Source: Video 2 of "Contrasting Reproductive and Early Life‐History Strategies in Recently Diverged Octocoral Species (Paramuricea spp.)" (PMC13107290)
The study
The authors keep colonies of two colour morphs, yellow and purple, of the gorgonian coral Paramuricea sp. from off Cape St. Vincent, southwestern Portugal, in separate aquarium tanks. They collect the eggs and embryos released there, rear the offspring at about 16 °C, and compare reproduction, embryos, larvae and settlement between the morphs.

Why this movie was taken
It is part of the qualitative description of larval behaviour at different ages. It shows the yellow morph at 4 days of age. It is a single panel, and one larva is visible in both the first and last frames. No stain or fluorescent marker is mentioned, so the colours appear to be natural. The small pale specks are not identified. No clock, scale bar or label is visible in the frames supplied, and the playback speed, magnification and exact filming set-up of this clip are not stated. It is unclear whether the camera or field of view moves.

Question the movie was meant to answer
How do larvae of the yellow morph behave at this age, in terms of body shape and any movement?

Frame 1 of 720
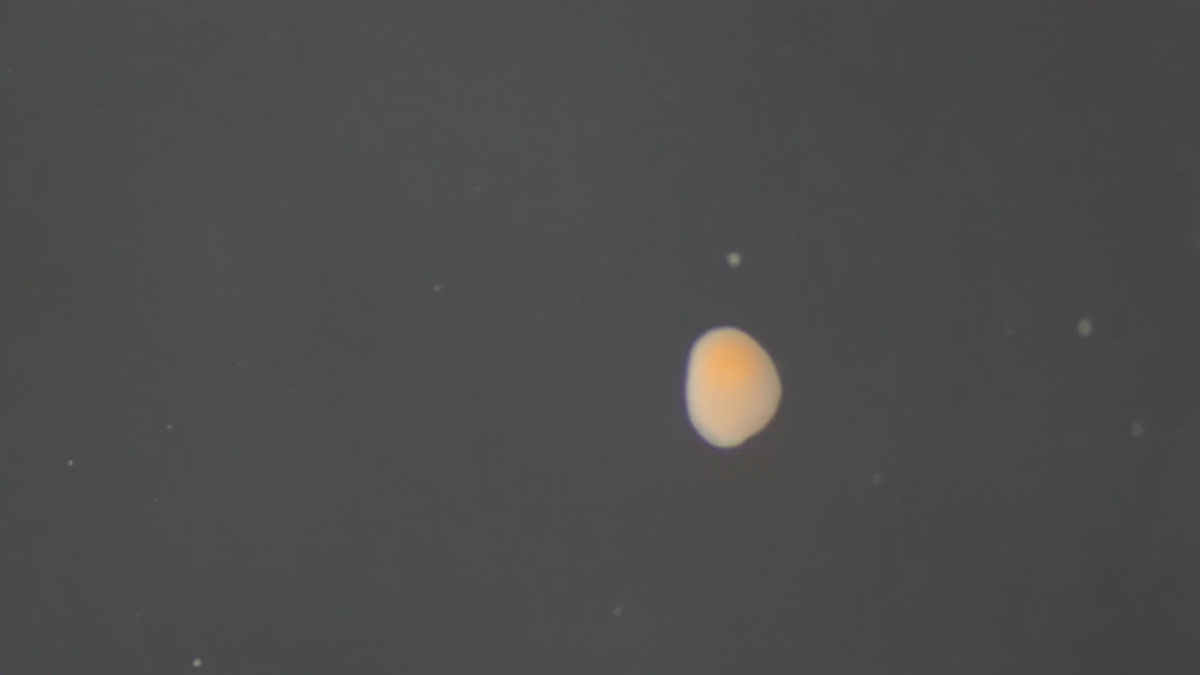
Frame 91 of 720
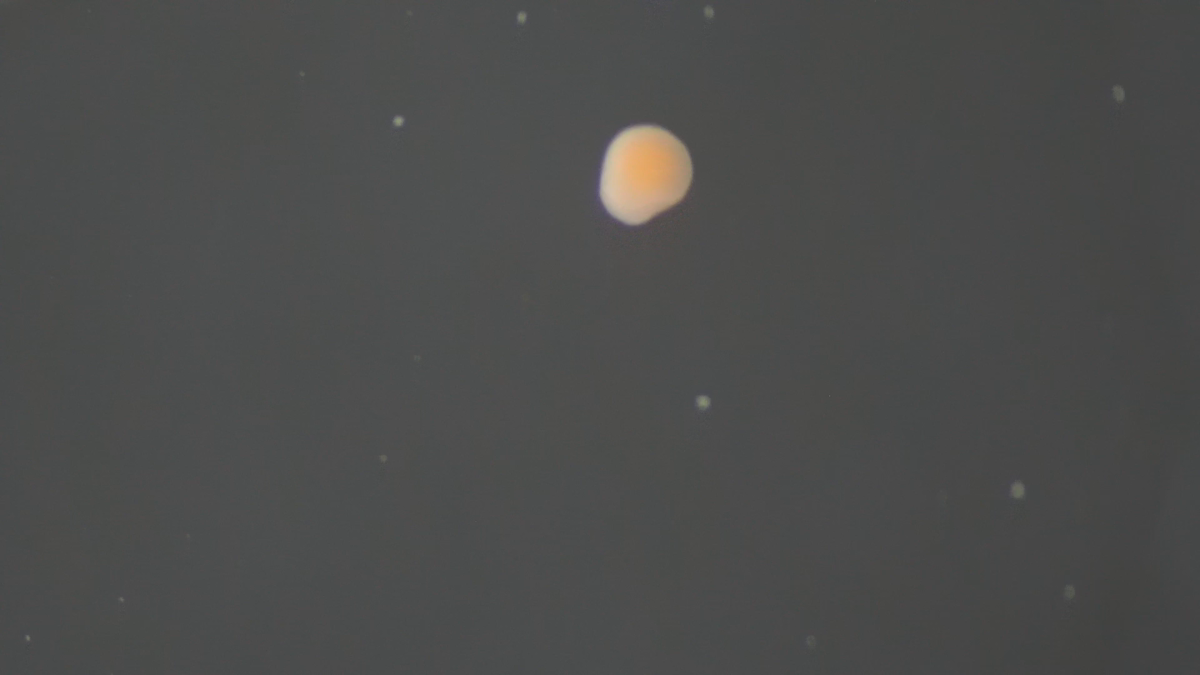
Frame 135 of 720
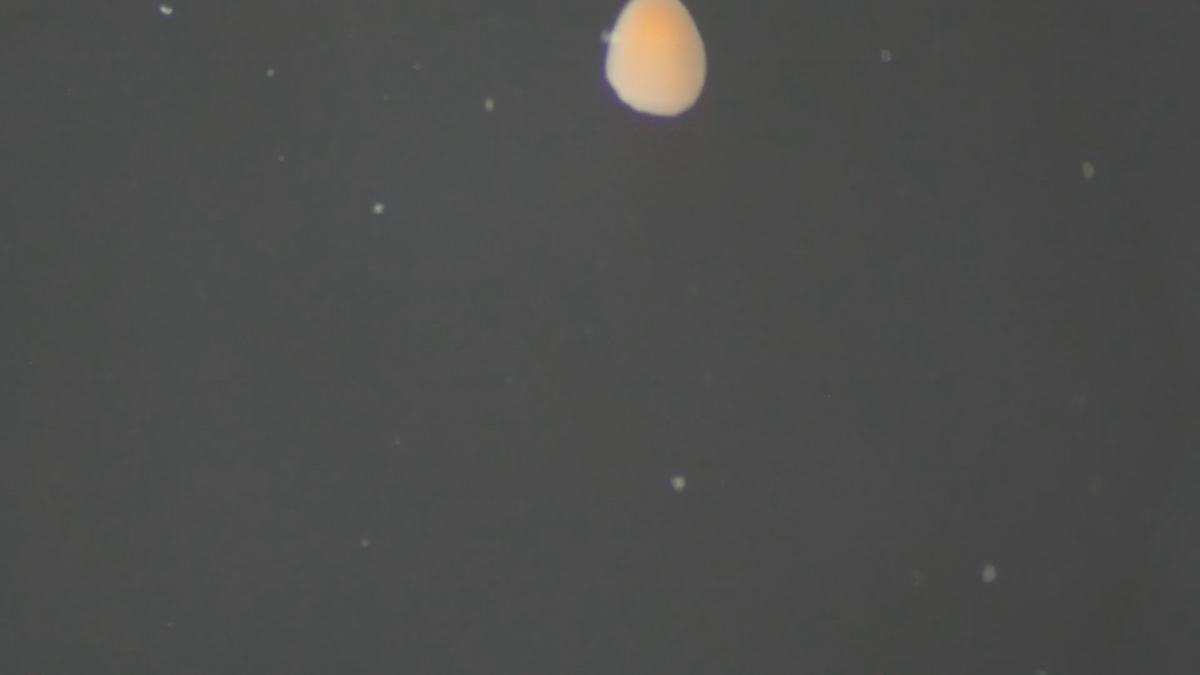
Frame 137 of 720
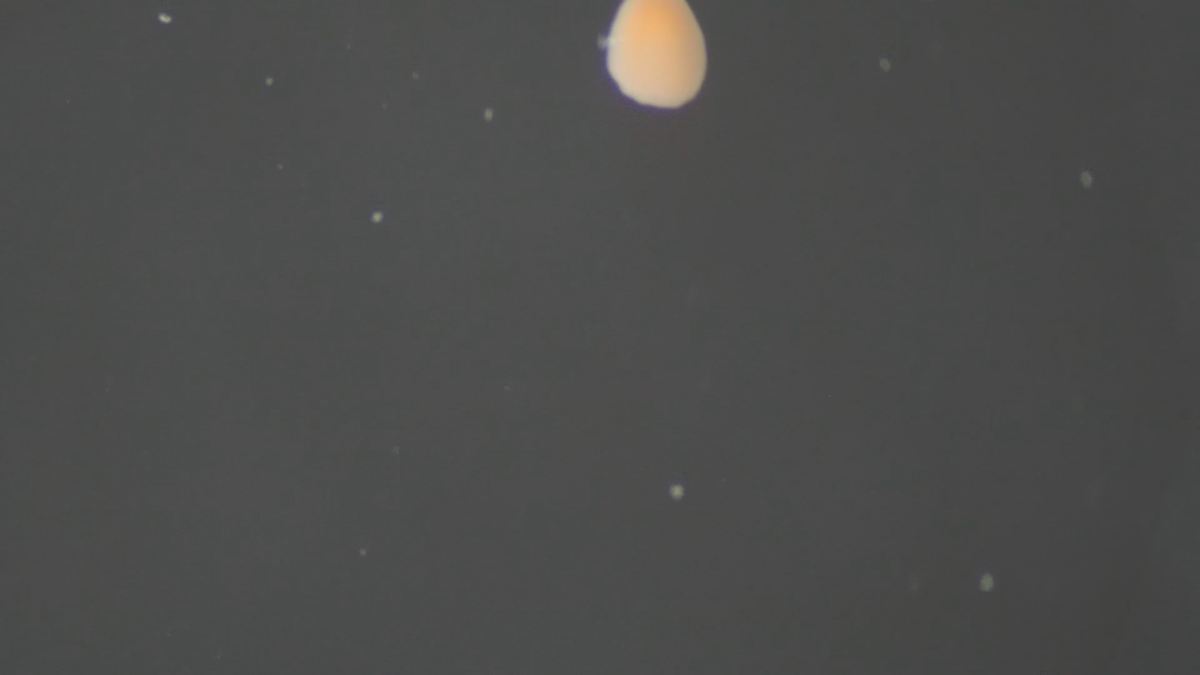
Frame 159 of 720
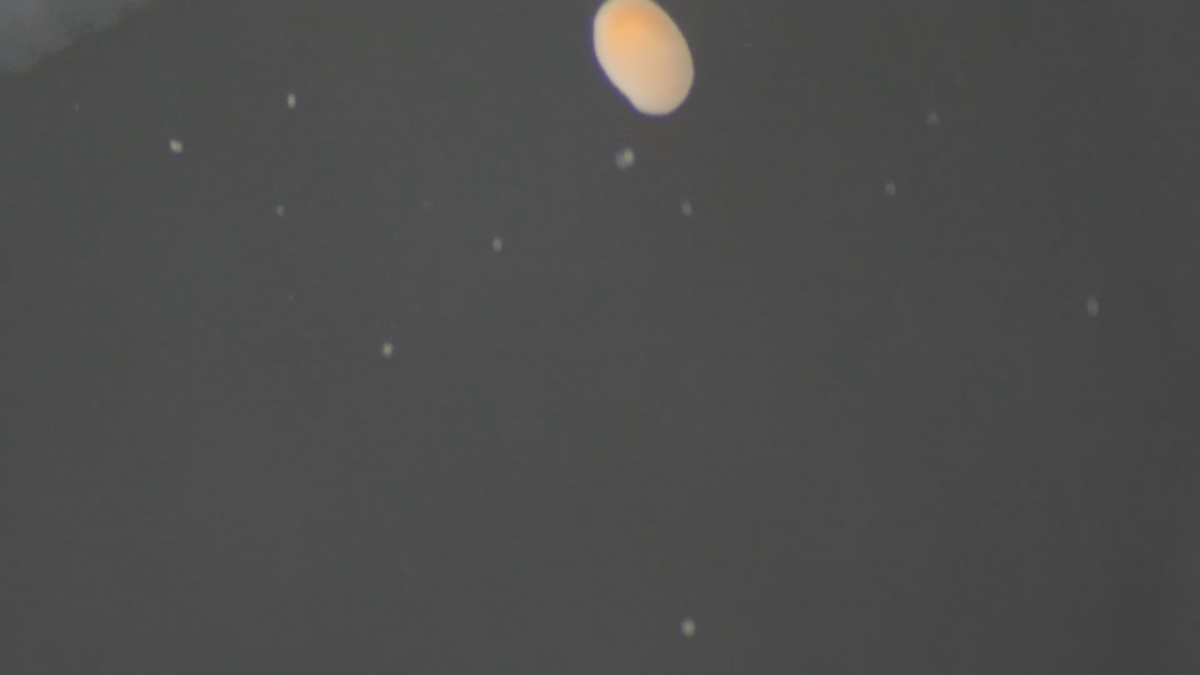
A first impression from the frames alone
Apparent shape changing at day 4 is mostly the projection of a spinning, lopsided, nearly rigid body. The larva passes through the same outlines in the same order about every 94 frames: bulge on one flank, slender ellipsoid, near-circle with central pigment, pinched rear, then broad and cornered. The swing of its axis keeps the same period. More than seven repeats argue for a fixed asymmetric body that spins and tips, because muscular contraction would have to stay in time with the spin. This matters because larvae of this age could be scored as changing shape often when they are mainly rotating. A later drop in shape changing could then mean that the larva becomes more symmetric or spins less, not that contractility is lost. The repetition is seen. Rigidity is inferred from one view.

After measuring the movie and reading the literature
Coral larva mostly rolls; small shape changes possible
In the one 4-day-old yellow coral larva filmed, most of the apparent shape changing can be reproduced by a single lopsided body rolling about once every 94 frames, but real deformations of up to about a tenth of body length are not excluded.

What could not be tested comes first: there is one larva, one view, and no ciliary arrest or muscle relaxation. Rigidity is therefore inferred, not shown.

The paper's caption says 4-day yellow Paramuricea larvae constantly change body shape. The question is whether this larva alters its body, or only shows different sides of it.

I outlined it in all 360 decoded frames; 338 are unclipped. Its outline cycles through slender, broad, near-round and lopsided forms, with seven near-round views 88-98 frames apart. The first reader's period is right. 'The same outlines in the same order' is too strong: outlines two cycles apart match better than one cycle apart (0.031 against 0.049 of mean radius), because the orange pole at first tips deeply and shallowly towards the camera in turn.

Could one fixed body do this? A single rigid shape on one smooth path, rolling once per cycle, fits to 1.55% of the radius, 98.1% of outline variance. All eight starts without that roll fitted worse, though two of the four starts with it also stuck at a poor fit, so local minima matter. The body must be lopsided: an axially symmetric one misses by 3.5%. A shape learned in one half fits the other nearly as well, and predicts about half of the variance in pigment position. Rolling and nodding therefore probably make most of the apparent change.

Several measurements count against strict rigidity. The misfit is twice the frame noise, rises once per spin even with a finer shape, and is as large as that from planted stretching of plus or minus 10%. A direct estimate gives smaller strain, sd 1.9% with one excursion near 8%, but that test recovers only about half of a planted strain. Flexing of several per cent remains possible. The first reader's point that contraction would have to keep time with the spin makes it unlikely as the main cause, but does not exclude it.

The one 12-day yellow larva does not roll detectably: it circles in the plane, bent to one side, with 3% variation in aspect ratio against 9%. It also slowly changes form late in the clip. This suits 'spins less', not 'more symmetric', but it is one animal per age. Purple movies were only viewed.

The paper scores rotation only in purple larvae. The pitfall is known: a Nematostella study warns that axis ratio is unreliable when larvae turn vertically, while Acropora larvae truly contract. What remains new is a likely correction to one caption for one larva.

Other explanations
R1. Muscular contraction is the main cause of the cycle: about 0.08. Against: pigment moves with the outline and one shape transfers between halves. For: free pose hides part of any deformation.
R2. Rolling plus real flexure of several per cent: about 0.5, compatible with 'mostly projection'. For: spin-locked residual, and misfit equal to planted +/-10%. Against: a coarse shape model, a concave flank that the convex fit cannot see, or a wrong depth branch could give the same.
R3. Nodding without rolling, or rolling at half rate: about 0.06. All 8 such starts fit worse (cost 48-63k against 30.7k). But of the 4 once-per-cycle starts only the 2 mirror-equivalent ones reached 30.7k; the other 2 stuck at 51.8k, so local minima matter and the no-roll class was not searched exhaustively.
R4. Segmentation, panning or scale artefact: below 0.03. Outlines are sharp and fitted scale drift is below 0.5%.
R5. Strictly steady one-frequency helical swimmer: about 0.1; alternate spins differ.

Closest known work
Nearest opened: PMC13499137, Nematostella planulae: axis-ratio changes in swimming studied as muscle-linked shape shifts, with the caveat that axis ratio is difficult to determine when larvae turn in the vertical plane. Same pitfall. What is left as new: applying it to this octocoral larva, with a fitted rolling lopsided body and an apparent cycle tied to the roll, against this paper's caption.
PMC13245902 (opened): Acropora larvae truly contract after dimming; tethered larvae that rotated or tilted were excluded. It speaks against assuming planulae are rigid.
PMC8340903 (opened): octocoral Dentomuricea planulae rotate slowly by cilia; no such shape analysis in passages read.
PMC7581755 (opened) and PMC7572417 (opened): nothing relevant in searched passages.
PMC8531007: abstract only, helical swimming in Tetrahymena.
Searches found no paper explaining planula shape changing as projection of a rolling asymmetric body; they cover only open titles and abstracts.

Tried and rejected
Free frame-wise rigid fits reached 1.3% rms, but a third of pose steps exceeded 40 degrees and pigment was poorly predicted; rejected as evidence and replaced by one smooth path. The order-6 fit first crashed and was rerun. Handedness is not claimed: the depth-reflected, opposite-spin solution fits identically. A mirror-outline test for half turns was uninformative (0.0625 direct against 0.0621 mirrored at about lag 48). 'Later larvae become more symmetric' is not supported by Video 3, whose larva is strongly bent. No seconds or micrometres are given because the clip has no clock or scale.

